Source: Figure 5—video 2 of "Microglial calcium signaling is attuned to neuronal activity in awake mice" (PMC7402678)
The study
The authors use two-photon microscopy through a cranial window in awake, head-restrained mice to test whether calcium signals in microglial somata and processes change when neuronal activity is raised or lowered.

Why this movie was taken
It belongs to a longitudinal experiment in which mice were given kainate (KA), a chemoconvulsant, had prolonged seizures (status epilepticus), and were re-imaged over 14 days. The label "D1 Post-KA" means one day afterwards. Microglia in somatosensory cortex (55–80 µm deep) express the cytosolic calcium sensor GCaMP6s (brighter when calcium rises) and a weak constant eYFP that shows cell shape; both are collected in the same channel. The signal is shown in false colour, apparently from black/blue (low) to yellow/white (high). Left: wider field with a yellow box; right: apparently the boxed area enlarged. Imaging was at 1 Hz; the printed clock runs from 00:00:00 to 00:14:52 (about 15 min) over 136 movie frames, about 6.6 s apart. Scale bar 20 µm (left panel).

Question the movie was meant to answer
How do microglial processes move over this period, and what, if any, is the relation between their movement and their calcium signal?

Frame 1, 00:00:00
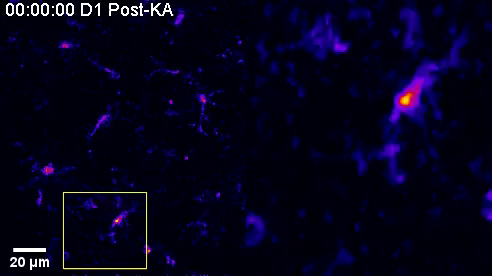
Microglia, the resident immune cells of the cortex, tile the tissue, each with a small soma and branched processes whose actin-driven tips extend and retract to survey synapses and neurons. In other work, ATP and ADP from active or injured cells act on P2Y12 receptors to steer these processes, and Gq-coupled purinergic receptors such as P2Y6 can release calcium from the ER. Resting microglia in awake mice are usually calcium-quiet. One day after kainate-induced status epilepticus, neurons and glia may still be releasing such signals, so the movie asks whether process movement and calcium rise together.

At the start, most microglia here are at low signal, with somata and short stretches of process only faintly visible. The boxed cell stands out: its signal peaks in what is probably the soma, continues into a thick process on one side, and fades along a thinner one on the other. That thinner process appears to fork, and one branch ends in a small swelling, possibly a bulbous tip of the kind seen on extending processes. Because GCaMP6s and the constant eYFP share a channel, and a thick soma holds more of both, one frame cannot show that calcium is raised; changes over time must decide that.

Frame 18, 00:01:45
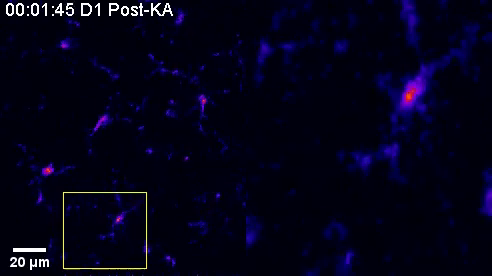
One small microglial compartment beside the boxed cell fires a brief calcium transient. Only a few micrometres across and already raised at the start, it flares to the top of the scale by 0:12 and is back near baseline by 0:32. So fast a rise and fall in place fits GCaMP6s reporting calcium release and clearance, probably ER release after purinergic input, though calcium entry is possible. At 0:32 a second spot about 15 µm away is briefly raised; a shared signal or spread is possible, but one sequence cannot show it.

The boxed cell does not join in: its soma signal drifts down modestly, suggesting that calcium is settling or the soma is shifting slightly in focus. Its forked process stays in place, but the swelling on one branch fades while the side branch persists, which weakens my reading of that swelling as an extending tip. No process visibly grows toward the flare in this interval.

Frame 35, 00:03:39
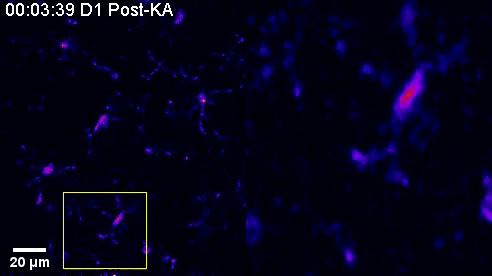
The boxed microglial cell fires a calcium transient that is strongest in its forked process but also includes its soma. The soma signal roughly doubles between 2:19 and 2:32 and stays high to 2:52. The fork starts rising at 2:25, reaches the top of the scale at 2:45 and is mostly down by 2:59. A rise this large and reversible must be calcium rather than the constant eYFP. The stretch between soma and fork stays dimmer than both, so ER release or calcium entry probably occurs in both places, though a thin link would also look dim. A neighbouring compartment at the box's edge flares first, from 1:59 to about 2:32. Released ATP could link the two, but coincidence remains possible.

Meanwhile the cell extends processes. A side process from the soma, only a short stub before, now carries a small swollen tip about 3 µm farther out, and the fork's left tip has advanced about 2 µm. Both stay out after calcium has fallen, which favours extension over a hidden branch being lit up. The fork's right branch regains the tip that faded earlier and reaches perhaps 1 µm beyond it.

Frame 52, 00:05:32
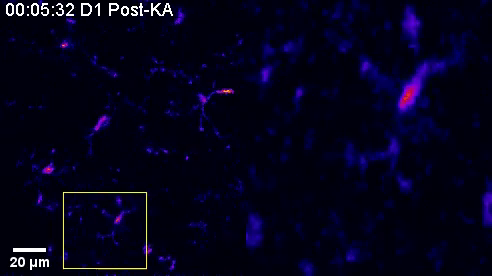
The microglia keep firing calcium transients one process at a time. The clearest is in the branched cell outside the box: a short stretch of one process reaches near the top of the scale at 5:32 while its soma stays near its usual level. About 70 s earlier, at 4:19, a different process of that cell was briefly raised in beads along its length. Separate branches firing at separate times suggest local triggers, perhaps small releases of ATP or ADP, rather than a wave from the soma.

In the boxed cell, the new side process fires at 4:39, strongest at its tip, rises less at 4:52, and is mostly down by 5:12. The soma peaks at 4:05, is low by 4:19 and peaks again almost as high at 5:05, just after the edge neighbour flares at 4:59; calcium could do this, but slight focus shifts could contribute. Movement has nearly paused: the side process and both fork branches keep the ground they gained and advance less than about 1 µm in these two minutes. The side process's transient therefore brings no visible extension or retraction of its own.

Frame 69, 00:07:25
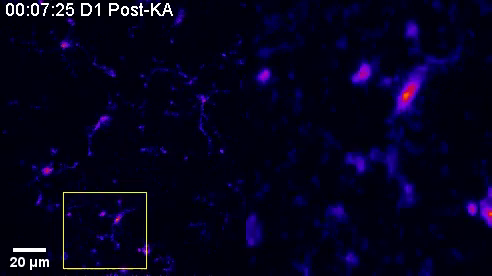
The calcium transients keep moving from one microglial compartment to another, while the boxed cell extends processes at low calcium. The process that was firing in the branched cell falls silent by 5:52, just as an elongated cell nearby reaches the top of the scale along its thick body, probably soma plus process. That body stays high to 6:19 and is mostly down by 6:25 without moving, so here the larger compartment takes part, not just a fine branch.

The boxed cell's soma dips, rises sharply at 6:19–6:25, and then stays moderate. Its fork is dim apart from a brief brightening at the end of the right branch, yet that branch lengthens by about 2.5 µm in under two minutes. The side process also advances about 2 µm, before its tip flares at 7:19. Extension here needs no large transient, though the sensor cannot exclude small calcium changes.

At the box's edge, the neighbour shows a faint inward projection at 6:45, before its calcium peaks at 6:59–7:05. A bulb remains at 7:25, so this is a candidate for extension preceding calcium, although rising calcium may simply reveal an existing branch.

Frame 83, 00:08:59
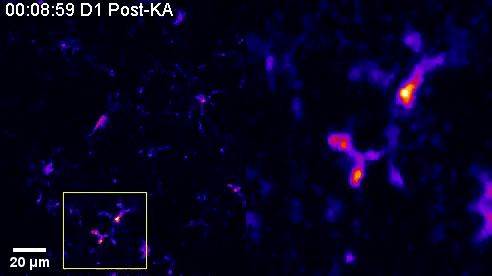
The boxed microglial cell's fork fires twice, and the two events recruit different branches. At 7:52 calcium reaches the top of the scale along both branches within one step, while the soma hardly rises; it has largely fallen by 8:12. By 8:45 a second transient fills the left branch's tip and a downward, bulb-ended twig, sparing the right branch. The edge neighbour flares one step earlier, at 8:39, hinting at a shared signal such as ATP, though chance remains possible.

Extension goes with this activity. The left tip, equally strongly lit in both events, reaches about 2 µm farther by 8:59 than at 7:52, or about 2 µm/min. The twig was not seen at 7:59, when its parent branch was strongly lit, but is 4–5 µm long by 8:45. That is about the speed of processes reaching toward laser injury, near 4.8 µm/min at peak (PMC4424843), so it may be growth, though calcium could be revealing an existing twig.

The right branch is at its longest at 7:52, about 13 µm from the fork's base, and looks shorter by 8:59. The soma peaks then and another cell dims, so a focus shift could contribute.

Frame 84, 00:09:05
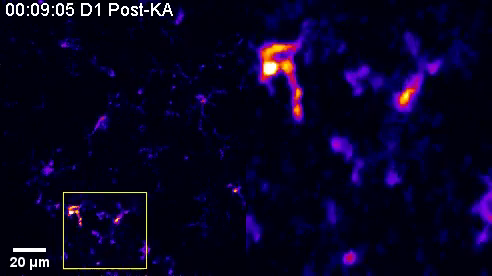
A microglial arbor at the far side of the box, almost silent at 8:59, fires a large calcium transient by 9:05, with its brightest spot at the top of the scale. The rise covers two or three connected branches and a beaded process, about 15 µm in all, within one 6.6 s step. That is far too fast for growth, and faint spots already marked the brightest point and the far end of the process. Calcium is therefore revealing existing branches. Regenerative ER release through IP3 receptors could recruit such a stretch, probably after purinergic input, but the step is too coarse to show where it began. Whether this arbor belongs to the boxed cell or a neighbour is unclear.

Meanwhile the boxed cell's fork quietens: its left tip and the twig dim sharply yet stay in place, so their calcium falls without clear retraction. The right branch keeps a faint swelling partway along while its thin far part is hard to see, which dimming, a focus shift or shortening could explain. The soma dims only modestly.

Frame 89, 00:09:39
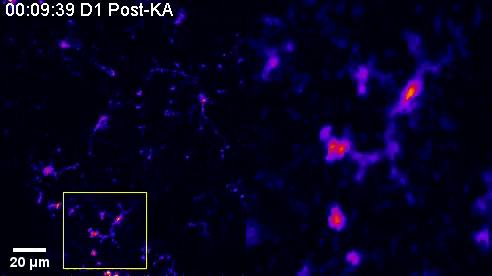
The arbor at the far side of the box clears its calcium unevenly. Its beaded process fades from 9:12, while two hot spots stay near the top of the scale until about 9:25; by 9:39 little signal remains. Clearance by SERCA and plasma-membrane pumps is probably faster in the thin process, or ER release continues at the hot spots.

As it ends, the boxed cell's fork fires again: its left tip, dim since 9:12, rises sharply at 9:39, and the soma, which had drifted down, recovers. A small knob about 3 µm beyond the tip is faintly visible from 9:25, before that rise, so the branch is probably extending before it fires, though faint signal could hide an existing branch. The side process moves too, at modest signal: its swollen end bends and reaches about 2 µm toward the fork. The twig and right branch are visible again, so dimming or a focus shift explains the right branch's earlier loss better than retraction.

A compact spot below the fork rises at 9:12 and stays raised, while the edge neighbour and a process beside it outside the box flare only briefly: nearby compartments keep different calcium timecourses.

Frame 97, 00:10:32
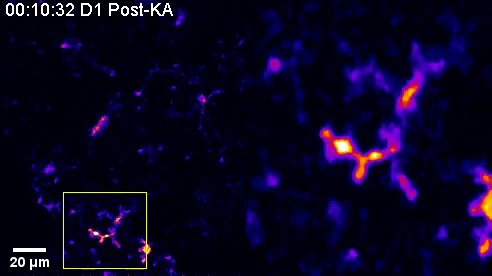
The boxed microglial cell fires two calcium events in its fork, the second far wider. The left tip peaks from 9:45 to 9:59, then most of the fork falls quiet by 10:19. By 10:25 calcium is high in both branches, the twig and the stretch joining them, while the soma changes modestly and its link to the fork stays dimmer. That favours release or entry within the fork over a wave from the soma.

By 10:32 the right branch dims near its base as its far end brightens, about 3 µm farther out. Faint signal already marked that end, so calcium probably spreads into existing process rather than the tip growing. The knob on the left branch has not clearly advanced. The side process is the one that extends, by about 2 µm toward the fork, with only moderate calcium, so the branch that fires most and the branch that moves most are different here.

A compartment at the box's edge starts rising by 10:05, before the wider event, so a shared purinergic signal is possible. Outside the box, the elongated cell's body and trailing process rise within one step at 9:45 and decay over about 40 s, whereas the branched cell's soma peaks at 10:05 and is down by 10:19.

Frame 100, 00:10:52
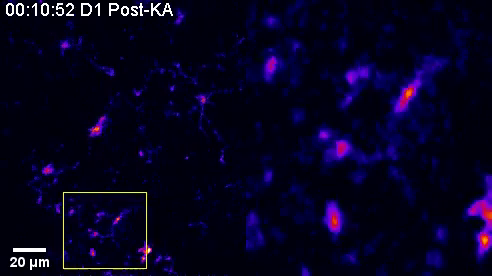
The wide calcium event in the boxed microglial cell's fork ends within about 20 s, clearing from its thin ends first. The right branch drops sharply and the twig starts to fade by 10:39, while the left swelling and the joining stretch stay at the top of the scale. The stretch falls by 10:45 and the swelling is down by 10:52. Thin processes, with more membrane per volume, probably pump calcium out faster, though release may simply last longer in the swelling.

The soma peaks at 10:39–10:45, after the fork. Calcium or IP3 could have reached it from there, but the link stays dim, so a separate soma event is equally possible.

The knob beyond the left tip keeps its place as calcium falls, so it looks like real structure, with no visible advance or retraction. The twig and right branch nearly vanish, which dimming or a focus shift explains without retraction. As the fork quietens, the compartment below it flares within one step at 10:52, where faint signal already lay.

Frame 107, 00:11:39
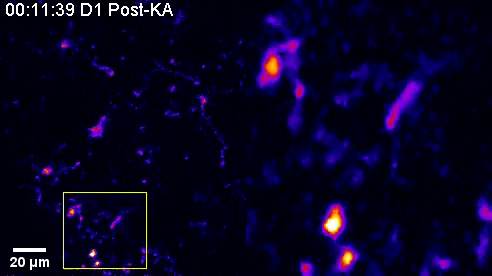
Microglial calcium stays compartmental, but long processes now take part. In the branched cell outside the box, one process of roughly 30 µm fires by 11:12, with signal beside the soma also high. By 11:25 it is nearly quiet while another process, apparently of the same cell, fires; that fades at 11:32 and is quiet by 11:39. Neither visibly changes course, so these events fit branch-specific ER release or entry.

The elongated cell changes shape. Since its event at 9:45 its body has become lobed and about twice as large in area, roughly 85 instead of 45 µm², and its trailing process has faded. Its signal is only modestly higher and other somata look unchanged, so this may be soma enlargement with process withdrawal, or a tilted cell entering focus.

The compartment below the boxed cell's fork truly peaks at 10:59. A spot about 8 µm away rises with it; both dip at 11:25 and recover by 11:32, suggesting shared input. The fork rises modestly at 11:05, then almost disappears, while the soma's bright lower end creeps about 2 µm down its process. The side process's tip advances about another 1 µm. At 11:32–11:39 probably the same arbor that fired at 9:05 fires again, hot spot first.

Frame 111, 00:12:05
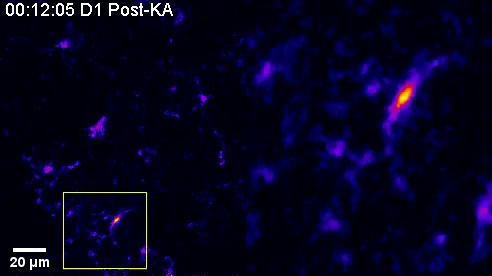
The microglial arbor at the far side of the box ends its second calcium event abruptly. Its hot spot and beaded process both drop by 11:45, whereas after 9:05 the hot spots outlasted the process, so release was probably shorter this time. About 15 µm of process fading in one step is far too fast for retraction; faint signal stays where the hot spot was.

The compartment below the fork and the spot 8 µm away now part. The spot is nearly quiet by 11:45, while the compartment declines over about 25 s. A shared trigger remains possible, but each clears calcium on its own.

The boxed cell's soma holds moderate until 11:59, then reaches the top of the scale at 12:05, in its middle rather than at the previously brighter lower end. A somatic transient is likely, though several cells outside the box dim then, so a focus shift may contribute. The fork stays faint, so it did not join in detectably and its movement cannot be judged.

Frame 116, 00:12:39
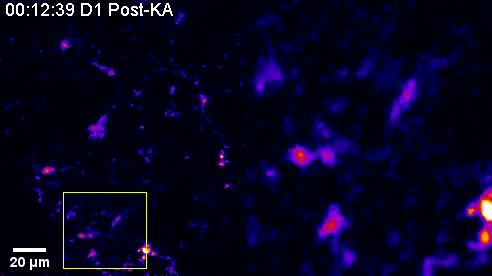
The boxed microglial cell keeps its soma calcium raised for about 20 s while its fork stays low, then the pattern reverses. From 12:12 to 12:25 the thin link to the fork is faintly continuous, so the compartments are connected, yet the soma signal does not visibly drive the fork. The soma, link and elongated cell outside the box dim together at 12:32, so a focus shift may contribute. Two spots at the left branch's end then rise at 12:39, probably a local release.

The outer spot lies about 5 µm beyond the inner one and is faintly present at 12:32, before its rise. A projection from this tip at 12:12–12:19 pointed elsewhere, so this is a candidate for tip remodelling preceding calcium, although a hidden branch may simply be revealed.

The edge neighbour flares within one step at 12:12, mostly clears by 12:19, and flares again at 12:39 with the fork, while the compartment below rises earlier, by 12:32. A shared purinergic signal is possible, but their timing differs.

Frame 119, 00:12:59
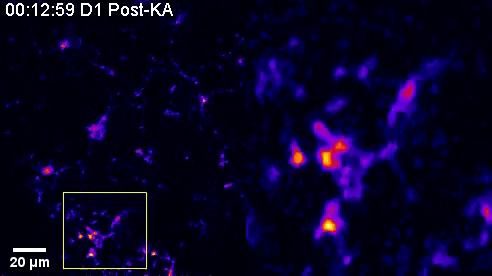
The boxed microglial cell's fork now fires a wide calcium event that starts in a fine branch and not in the soma. By 12:45 the inner spot at the left branch's end has dimmed while the outer one stays fairly high. At 12:52 a downward twig, probably the one seen at 8:45, brightens most at its bulb. By 12:59 the bulb has dimmed while calcium is high at the left branch and moderate through the rest of the fork and its link to the soma, which barely changes. Calcium or IP3 could have spread up from the twig, or separate releases could have followed in turn.

Faint signal already lay at the bulb and along the upper projection, so the sudden filling is calcium, not growth. That projection's end nevertheless lies 1–2 µm beyond where the left tip was lit at 11:05, so slow extension probably continues underneath. The outer spot peaks with the fork at 12:59 but stays put and looks separated from the lit branch, so it may belong to another process.

The edge neighbour quietens before the fork fires, while the compartment below peaks at 12:45, dips, then flares at its lower end. Outside the box, a small cluster flares at 12:52 and is mostly down by 12:59.

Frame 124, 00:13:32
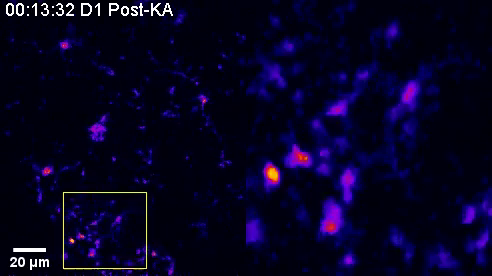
The boxed microglial cell's fork falls quiet as calcium in the compartment below it climbs to the top of the scale, with its soma only modestly signalling. By 13:05 the fork and its link to the soma are fading, while the compartment and a spot about 8 µm away light together, joined by a thin bridge. If this is the spot seen at 10:59, their paired rises probably reflect one process, not just shared input. The bridge goes first, and the compartment stays high until 13:12 before dropping sharply.

The downward twig, probably the one seen at 12:52, peaks at 13:25 without relighting the fork, so a twig event does not always recruit its parent branch. The side process is moderately raised from 13:12, and its tip now reaches close to the fork's left tip.

The outer spot broadens toward the fork by 13:19, before its calcium peaks at 13:25. Tip remodelling is possible, though dim neighbouring process could be filling with calcium. A spot farther out brightens at 13:19, dips, then peaks at 13:32 in place, so the two do not fire in step. Outside the box, the elongated cell's body has gone on rounding up, to about 110 µm².

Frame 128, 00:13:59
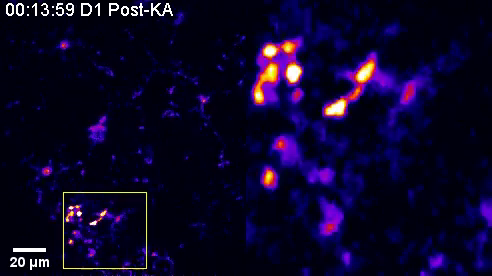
The boxed microglial cell's side process, which has been lengthening from the soma toward the fork, now fires its largest transients. By 13:45 about 15 µm of it, with a swelling at each end, lights within one step. By 13:52 the joining stretch and the swelling nearer the soma have dropped while the distal swelling stays high, then the whole process refires by 13:59, when a faint link to the soma shows. The soma itself stays low, so release or entry is probably within the process. Faint signal marked its path at 13:39, and the distal end advances no more than about 1 µm between events: here extension came first and strong calcium followed.

A cluster of branches at the far side of the box starts rising in separate spots at 13:52 and reaches the top of the scale by 13:59, mostly where faint spots already lay. Its peak coincides with the refiring, which fits shared purinergic input, perhaps ATP, though chance remains possible. A curved process just outside the box fires at 13:45 and is quiet by 13:59.

The outer spot fades by 13:39. A new hot point then appears about 4–5 µm away, so tip remodelling remains only a candidate. The spot farther out stays raised in place.

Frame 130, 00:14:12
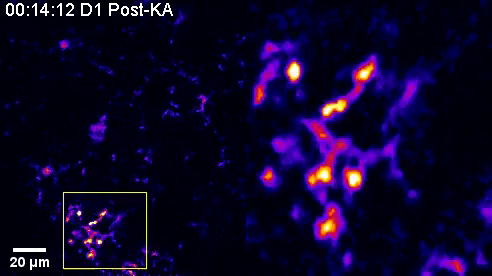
The boxed microglial cell's fork fires again, now as a much-branched arbor in the middle of the box. At 14:05 calcium is modest in its bulbs. By 14:12 the bulbs, one of them probably on the downward twig, are at the top of the scale, the left branch is moderate, and the thin stretch of more than 10 µm leading back toward the soma is only faintly lit. The soma stays low, so this is probably release or entry within the fork. Parts of this layout were faintly visible at 14:05, so the sudden change is calcium filling process, but the left branch reaches well beyond its length when it fired earlier, so it has also been extending. The separate compartment just below rises in the same step; shared purinergic input, or spread if the two touch, could link them.

The far-side cluster that peaked at 13:59 fades over two steps, except one spot that stays high. The side process keeps both swellings raised as its thin link dims, again suggesting faster clearance in thin process. A compartment at the box's lower edge flares at 14:05, and its hottest point then shifts about 4 µm as the first dims. None of these processes clearly moves within this interval.

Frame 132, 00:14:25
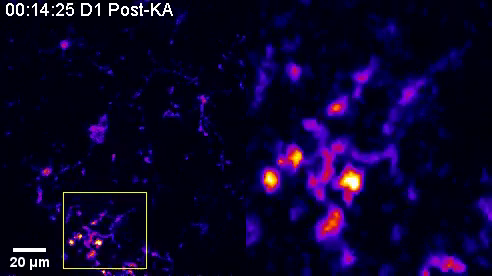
The boxed cell's fork ends its shared event, then only one of its bulbs refires. The bulbs drop together by 14:19, but by 14:25 the one probably on the downward twig is back at the top of the scale and looks broader, while the left branch resolves into thin, moderately lit branches. One branch of a fork can thus re-release or admit calcium alone, and the soma stays low throughout. The broader bulb and a short extension below it are candidates for remodelling, though stronger calcium would also make them look larger.

The compartment below stays high at 14:19 as the bulbs fall, then dims as one refires, so it does not simply drive them. Two compartments about 7 µm apart, beyond the fork's left branch, also peak at 14:25. The inner one was already rising at 14:19, so shared purinergic input would need staggered responses.

The side process loses its link and the swelling nearer the soma first; its distal swelling fades last, in place. The strongest activity in this process therefore ends without clear retraction of its tip.

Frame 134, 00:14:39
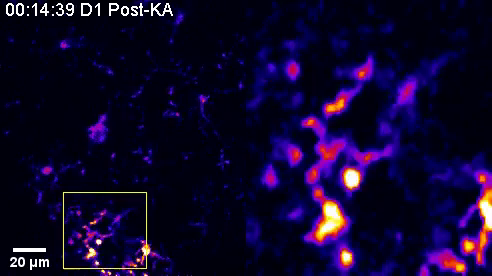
Microglial calcium activity now spreads across the box and again recruits the edge neighbour, this time as a large arbor, while most cells outside stay quiet. It starts to rise at 14:32 and by 14:39 is at the top of the scale, with connected signal over about 18 µm, including a thin inward branch of about 5 µm. That branch appears within one step, too fast for growth, so calcium is probably filling existing process. Such clustering fits locally released ATP or ADP, though regenerative ER release within each cell could contribute.

In the boxed cell's fork, the bulb that refired stays at the top of the scale but rounds up, and the short extension below it is gone by 14:32. That weakens my outgrowth candidate: the extension dimmed or retracted while bulb calcium stayed high. The side process peaks at 14:32, then declines in place, its end lying about 4–5 µm from the fork's left tip. The compartment below and a spot beneath it peak only at 14:39, as the two compartments beyond the left branch fade, so any shared trigger meets staggered responses.

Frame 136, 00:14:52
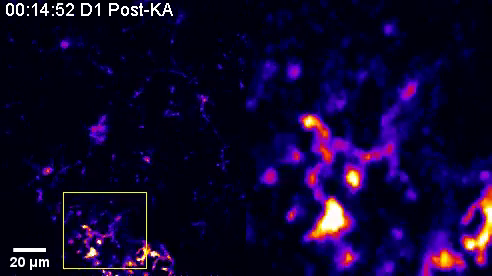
The edge neighbour's arbor now recruits its outlying branches. By 14:52 calcium is high in curved processes up to about 17 µm outside the box, where signal was mostly faint at 14:39, so existing process is filling as release, probably regenerative, spreads or recurs. The inward branch brightens too, without clearly advancing.

Meanwhile the boxed cell's side process, about 14 µm of it, almost vanishes within one step by 14:45, leaving faint signal at its distal end; that is clearance, not retraction. In the fork, the left tip dips, then reaches the top of the scale at 14:52. The rounded twig bulb shrinks as its signal falls, so its earlier breadth was probably mostly calcium. The compartment below stays high while the spot beneath it fades.

Over these 15 minutes the boxed cell has lengthened its processes: the fork's left branch runs about 21 µm from the fork's base, against about 8 µm at the start, and the side process has grown from a short stub by roughly 15 µm. Calcium rises and clears within seconds on top of this slow extension, and activity has increased as the processes grew. Transient and movement do not match one for one, so no causal order is established.

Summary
Microglia extend branched processes that sense signals such as ATP, and GCaMP6s reports the calcium that follows. One day after kainate seizures, calcium rises mostly branch by branch, in seconds to tens of seconds, probably through local ER release or entry. The boxed cell's fork fires at 2:45 together with its soma, at 7:52 and 8:45 through different branches, and widely at 10:25, 12:59 and 14:12, often while the soma stays low. A far-side arbor fires at 9:05 and 11:32–11:39. Activity in and beside the box grows severalfold from the first five minutes to the last, and by 14:52 it includes a large arbor of the edge neighbour.

Beneath these flashes the boxed cell extends processes. The fork's left branch lengthens from about 8 to 21 µm, fastest at about 2.5 µm/min between 7:52 and 9:45. Its right branch gains about 5 µm by 7:52. A side process grows from a stub by about 15 µm, bending until its end lies 4–5 µm from the left tip.

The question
Partly answered. Processes extend at about 1 µm/min on average, in bouts, and over minutes the extending processes are also those that fire most. Tissue drift stays below 1 µm, and equally bright early transients show nothing beyond the tips, so calcium alone does not explain the lengthening. Event by event the link is loose. The right branch extends between 4:39 and 7:45 at low calcium and fires at its longest; the side process fires hardest (13:45–14:32) only after most of its extension; the left branch extends fastest while firing repeatedly. Over bins of about a minute, speed and calcium show no consistent relation across the three. In other work, blocking purinergic calcium transients did not slow processes moving toward laser injury, whereas chelating calcium did, slightly (PMC4424843). The shared channel, hidden dim branches and focus shifts leave cause and order unresolved; a separate constant structural marker would be needed.

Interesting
1. The left branch and side process start about 18 µm apart and approach each other as activity concentrates there. Microglial process convergence onto small foci increases after kainate seizures (PMC5237828), so a local source, such as a stressed neuron or small vessel injury, could attract and excite them. The approach is visible; its cause is a guess. An extracellular ATP sensor and P2Y12 or P2Y6 block would test it.

2. A lower branch of the boxed cell's fork reaches toward the compartment below, which is faint at 8:59 and intensely active at 14:52. This could be attraction to a shared target or contact between two microglia. Confidence is low to moderate. Colouring cells individually and imaging in 3D would show whether they touch.

3. After its calcium event at 9:45, the elongated cell outside the box swells from about 45 to 110 µm² and its trailing process fades at times, without lasting brightening. Other somata keep their shape, so whole-field focus drift alone is unlikely. It may be rounding toward an amoeboid state, as microglia do after peripheral LPS (PMC4424843), or a tilted cell entering focus; confidence is moderate. Z-stacks with a constant red marker would decide.

